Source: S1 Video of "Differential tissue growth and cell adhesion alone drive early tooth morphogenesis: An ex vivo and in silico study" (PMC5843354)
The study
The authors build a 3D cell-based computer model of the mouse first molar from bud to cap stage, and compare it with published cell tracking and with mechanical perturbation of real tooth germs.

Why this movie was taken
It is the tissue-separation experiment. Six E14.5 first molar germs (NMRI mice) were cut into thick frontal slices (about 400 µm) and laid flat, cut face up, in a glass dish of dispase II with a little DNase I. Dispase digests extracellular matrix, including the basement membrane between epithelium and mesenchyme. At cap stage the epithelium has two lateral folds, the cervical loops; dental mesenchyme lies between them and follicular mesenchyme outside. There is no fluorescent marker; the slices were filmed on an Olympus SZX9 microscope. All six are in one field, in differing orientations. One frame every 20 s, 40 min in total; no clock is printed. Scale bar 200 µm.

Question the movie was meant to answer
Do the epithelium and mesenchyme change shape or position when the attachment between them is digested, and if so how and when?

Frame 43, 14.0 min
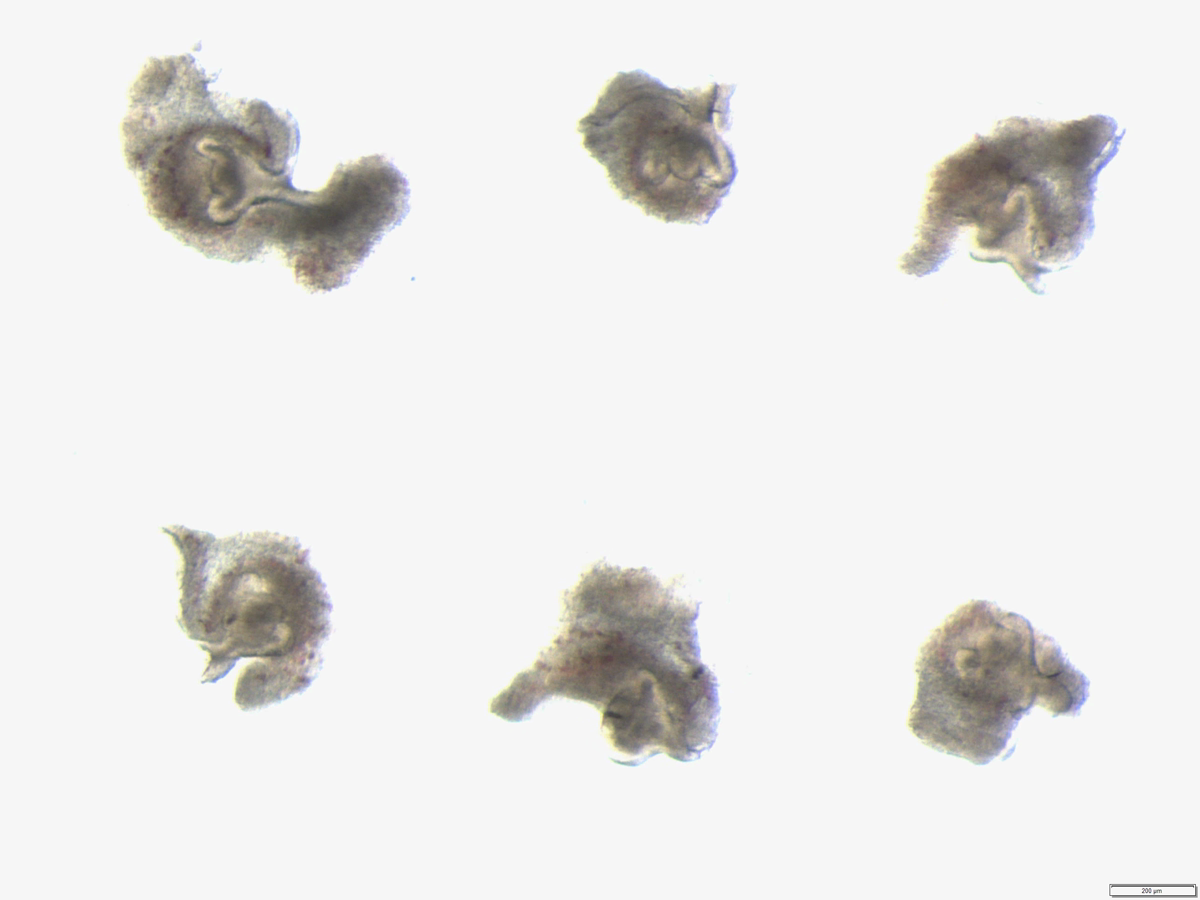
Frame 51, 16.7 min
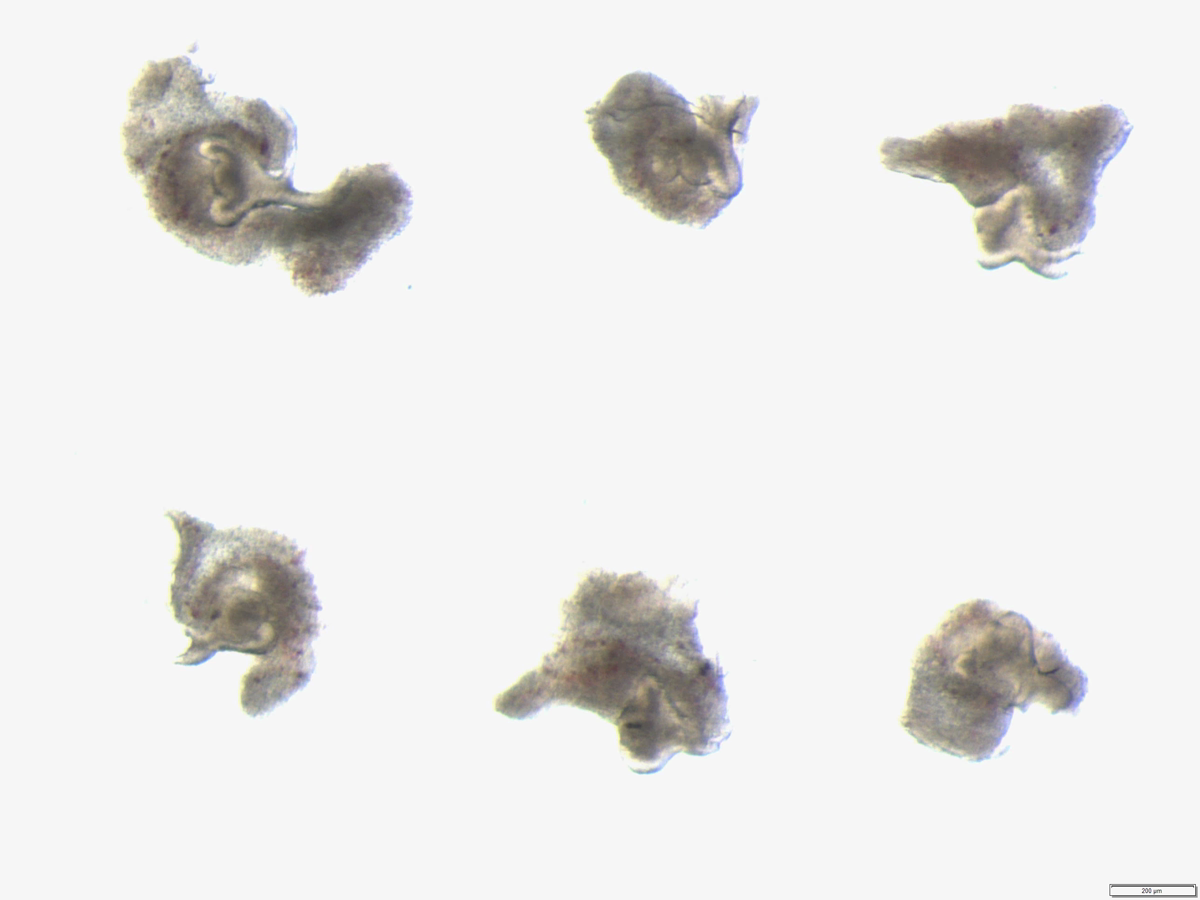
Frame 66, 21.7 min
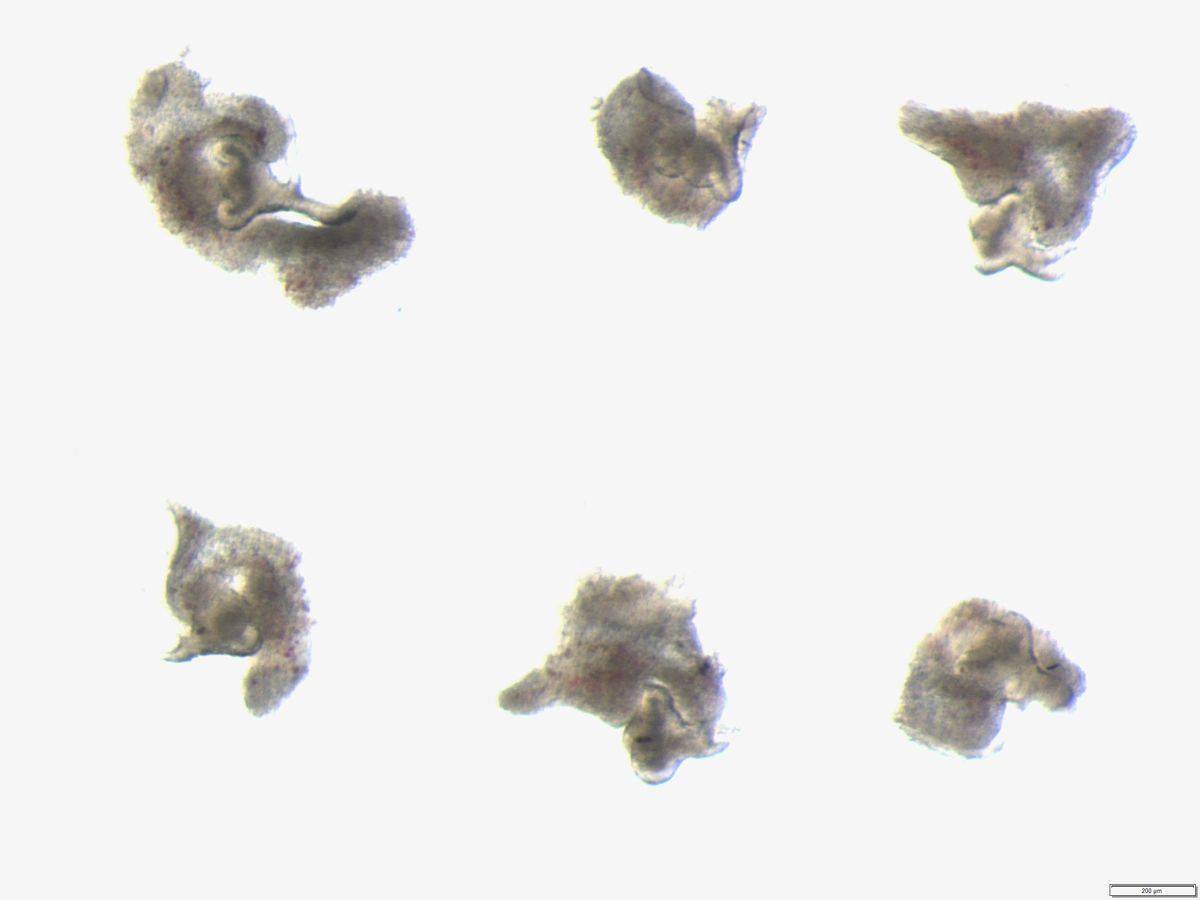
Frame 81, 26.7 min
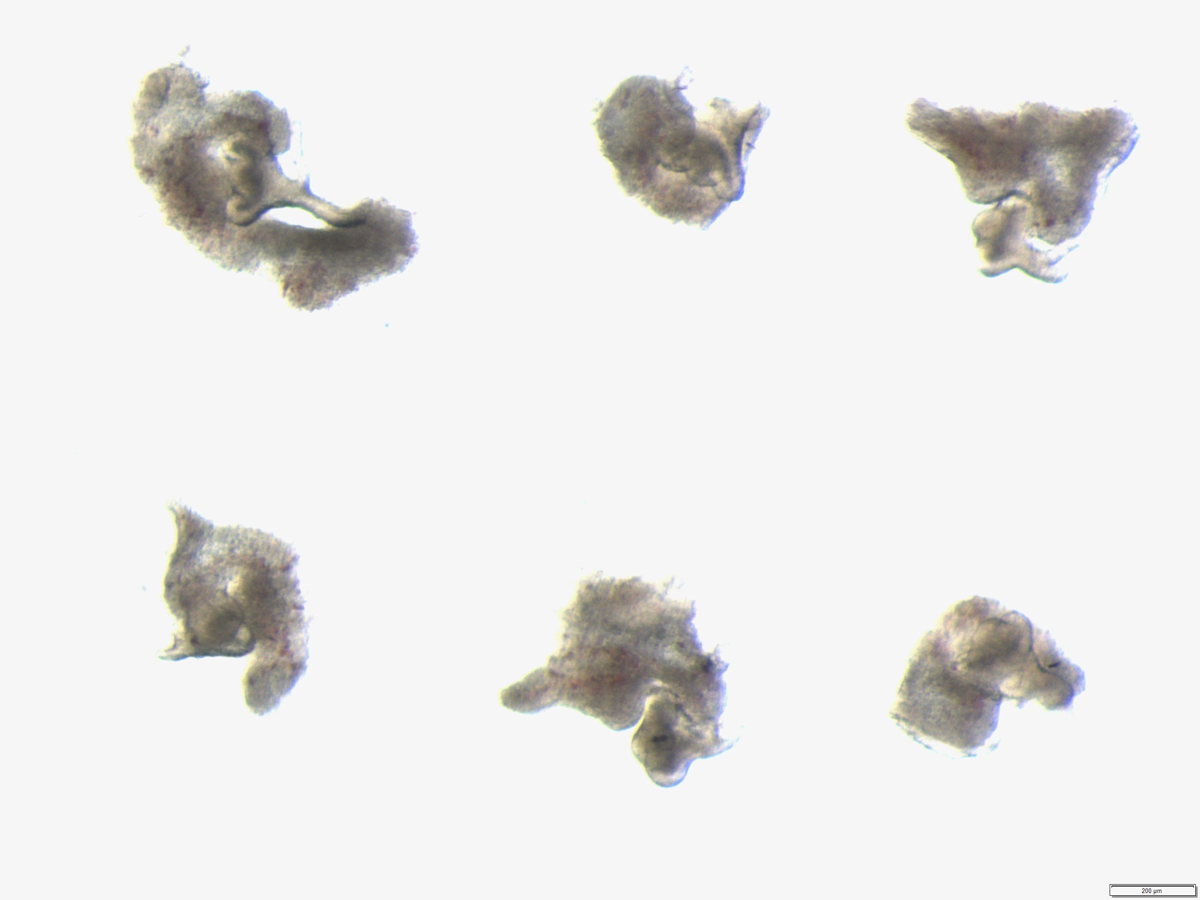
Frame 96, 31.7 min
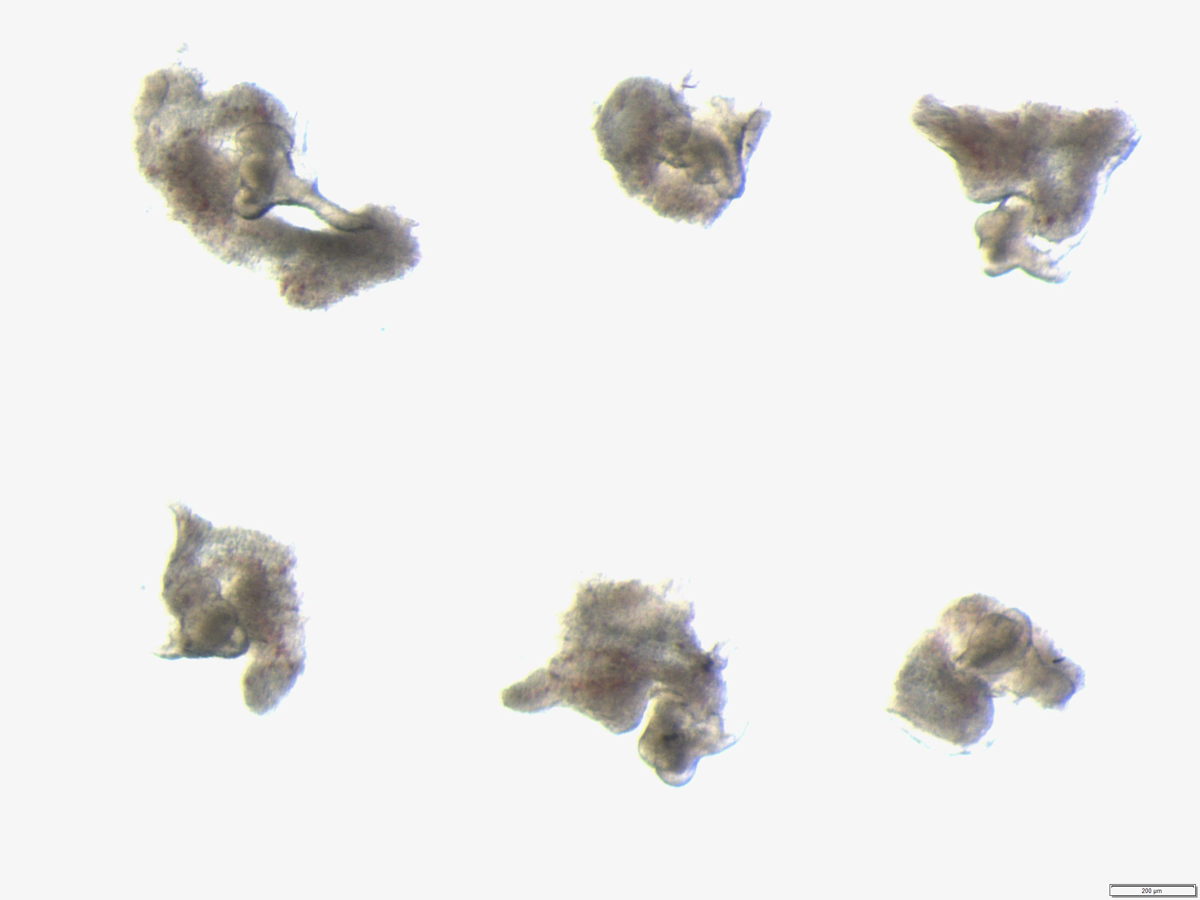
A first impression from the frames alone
Mesenchyme keeps its stored stress for more than half an hour and releases it germ by germ. Seen: releases are spread over nearly 30 min in one dish, yet the top-middle lobe still jumps about 35 µm in 20 s at about 39 min and the lower-right lobe still swings outward at 33-36 min. A quickly relaxing viscous tissue would have lost a pre-set elastic bend by then. Inference: the stress is either held by slowly relaxing solid-like tissue or continually renewed by contractility, and release time may be set by a threshold for peeling the last attachment. That would separate when attachment fails from how hard the tissue pulls.

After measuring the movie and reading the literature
Late tissue swings follow an earlier partial release
In one dish of enzyme-treated mouse tooth slices, five of six clearly began to come apart between about 11 and 17 minutes, and two of the six made a large further swing at 32-40 minutes, so some pull is still there late, but the movie cannot say whether it was stored or continually renewed.

When dispase frees the mesenchyme of a cap-stage molar slice, one flank peels from the epithelium and swings away. The first reader saw that these swings are not simultaneous and argued that the mesenchyme keeps its stress for over half an hour.

The tests that would decide this, cutting the last attachment at set times, blocking myosin, matching geometry, measuring force, cannot be run on this movie. What can be counted is timing. Abrupt late swings occur in 2 of 6 germs: lower-right from about 32 min and top-middle from about 38 min. A third, top-left, has a slow late bout, and three are quiet. For five of six, the first fast bout falls at 10.7-16.7 min whatever threshold is used. The lower-right germ is the exception: it has a weak bout at 14.7 min that disappears at a strict threshold, although it deforms about twice as much as in control windows and its lobe then creeps. So the top-middle late swing is a second stage, the lower-right one probably is. Even 'first bout' is approximate, since the lower-left lobe is already parting slowly before 12 min.

The quoted jump of 35 um in 20 s is too large. The lobe moves about 11 um, at most about 22 um near its inner flap; 38 um is the net over three minutes.

Late lobe speeds are 3.5-8 times below the two fastest early swings, which fits decay. Yet three early germs are slower than the late ones, and top-middle is faster the second time (40 against 21 um/min), which does not. With six unlike slices, decay is neither shown nor excluded.

The simplest explanation is staged peeling: enzyme loosens each slice on a broadly similar clock, and remaining contacts, visible in both late germs, decide when a lobe swings. That contacts set the time is inference. Some late drive probably exists, but elastic storage, renewed contractility, rounding and partial tipping of a thick slice are untested. Flow is unlikely, because three germs stay still, though top-left and top-middle motion overlaps the lower-right swing.

The source paper reports the recoil, a line of tension and typical times, but no per-germ onset or speed; S9 and S10 are simulations. Tension held by tooth slices is known: later molar slices spring open on cutting and relax for an hour, and placode slices recoil within a minute. What remains is a modest timing detail in two of six slices from one dish.

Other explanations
Sources of the pull (not exclusive):
1. Long-stored elastic stress, about 35%. For: abrupt late motion; TM late faster than its own first bout (40 v 21 um/min). Against: TM had partly released and BR crept before; late lobe speeds 3.5-8 times below BM/TR.
2. Stress renewed by contractility or tissue rounding, about 45%. For: TM lobe rounds into a ball after frame 55; tooth tissue recoil is active elsewhere. Against: no drug or marker here.

Others:
3. Stress does decay, hidden by unlike geometries, about 25%. For: the two fastest swings are early. Against: TM first, BL and TL are early and slow.
4. Flow, handling or a shared disturbance, under 10%. For: TM, TR and BL cross 4 SD at the same frame (41), and TL/TM motion overlaps BR's late swing. Against: TR, BL and BM do not move with the late swings; a shared jitter at transitions 29 and 77 released nothing.
5. Out-of-plane tipping of a thick slice, 15-20% as main cause. For: BR narrows in projection (106 to 94 thousand um2); TM's flap overlies epithelium. Against: visible gaps open in plane.

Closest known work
Nearest: PMC12079774 (Piper & Green 2024; opened). E15.5+ molar slices: cutting the papilla springs the cervical loops open at once (n = 6), with further opening over 60 min, called viscoelastic relaxation; dispase also used. Same: explants hold mesenchymal tension; fast then slow recoil. Differs: later stage, mechanical cut, papilla.

PMC5010284 (Morita 2016; passages read): dispase reorients loops at E14.5 and E15.5, not E13.5, with a movie. Same assay; no timing in the passages read.

PMC4784948 (Panousopoulou & Green 2016; passages read): E12.5 placode slices recoil within a minute, bend 40 degrees in 150 s; EGTA inhibits recoil; cytochalasin and blebbistatin slices are shown without flexion. Differs: epithelial and cut.

PMC6761786 (passages read): removal of mesenchyme reoriented loops without relaxing them or other bends.

Left as new: only a two-stage, asynchronous timing in 2 of 6 enzyme-separated slices.

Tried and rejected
Repeated frames and illumination change (none). Dish-wide jolt (none seen in TR, BL, BM). Onset threshold sweep: 5 of 6 stable, BR not, so 'all six start together' was narrowed. Silhouette-tip tracking jumps between features (TR frames 53-55), replaced by flow tracks; two of three BR seeds sat at a faint margin, but a two-point lobe track agrees in timing. Block matches with correlation above 1 discarded. Late-window correlations between germs: the three quiet germs correlate at 0.86-0.91, read as shared imaging jitter; TL-BR 0.52, TL-TM -0.74, not interpretable with single bouts. Recoil versus time was not fitted: geometry unmatched, TM truncated.

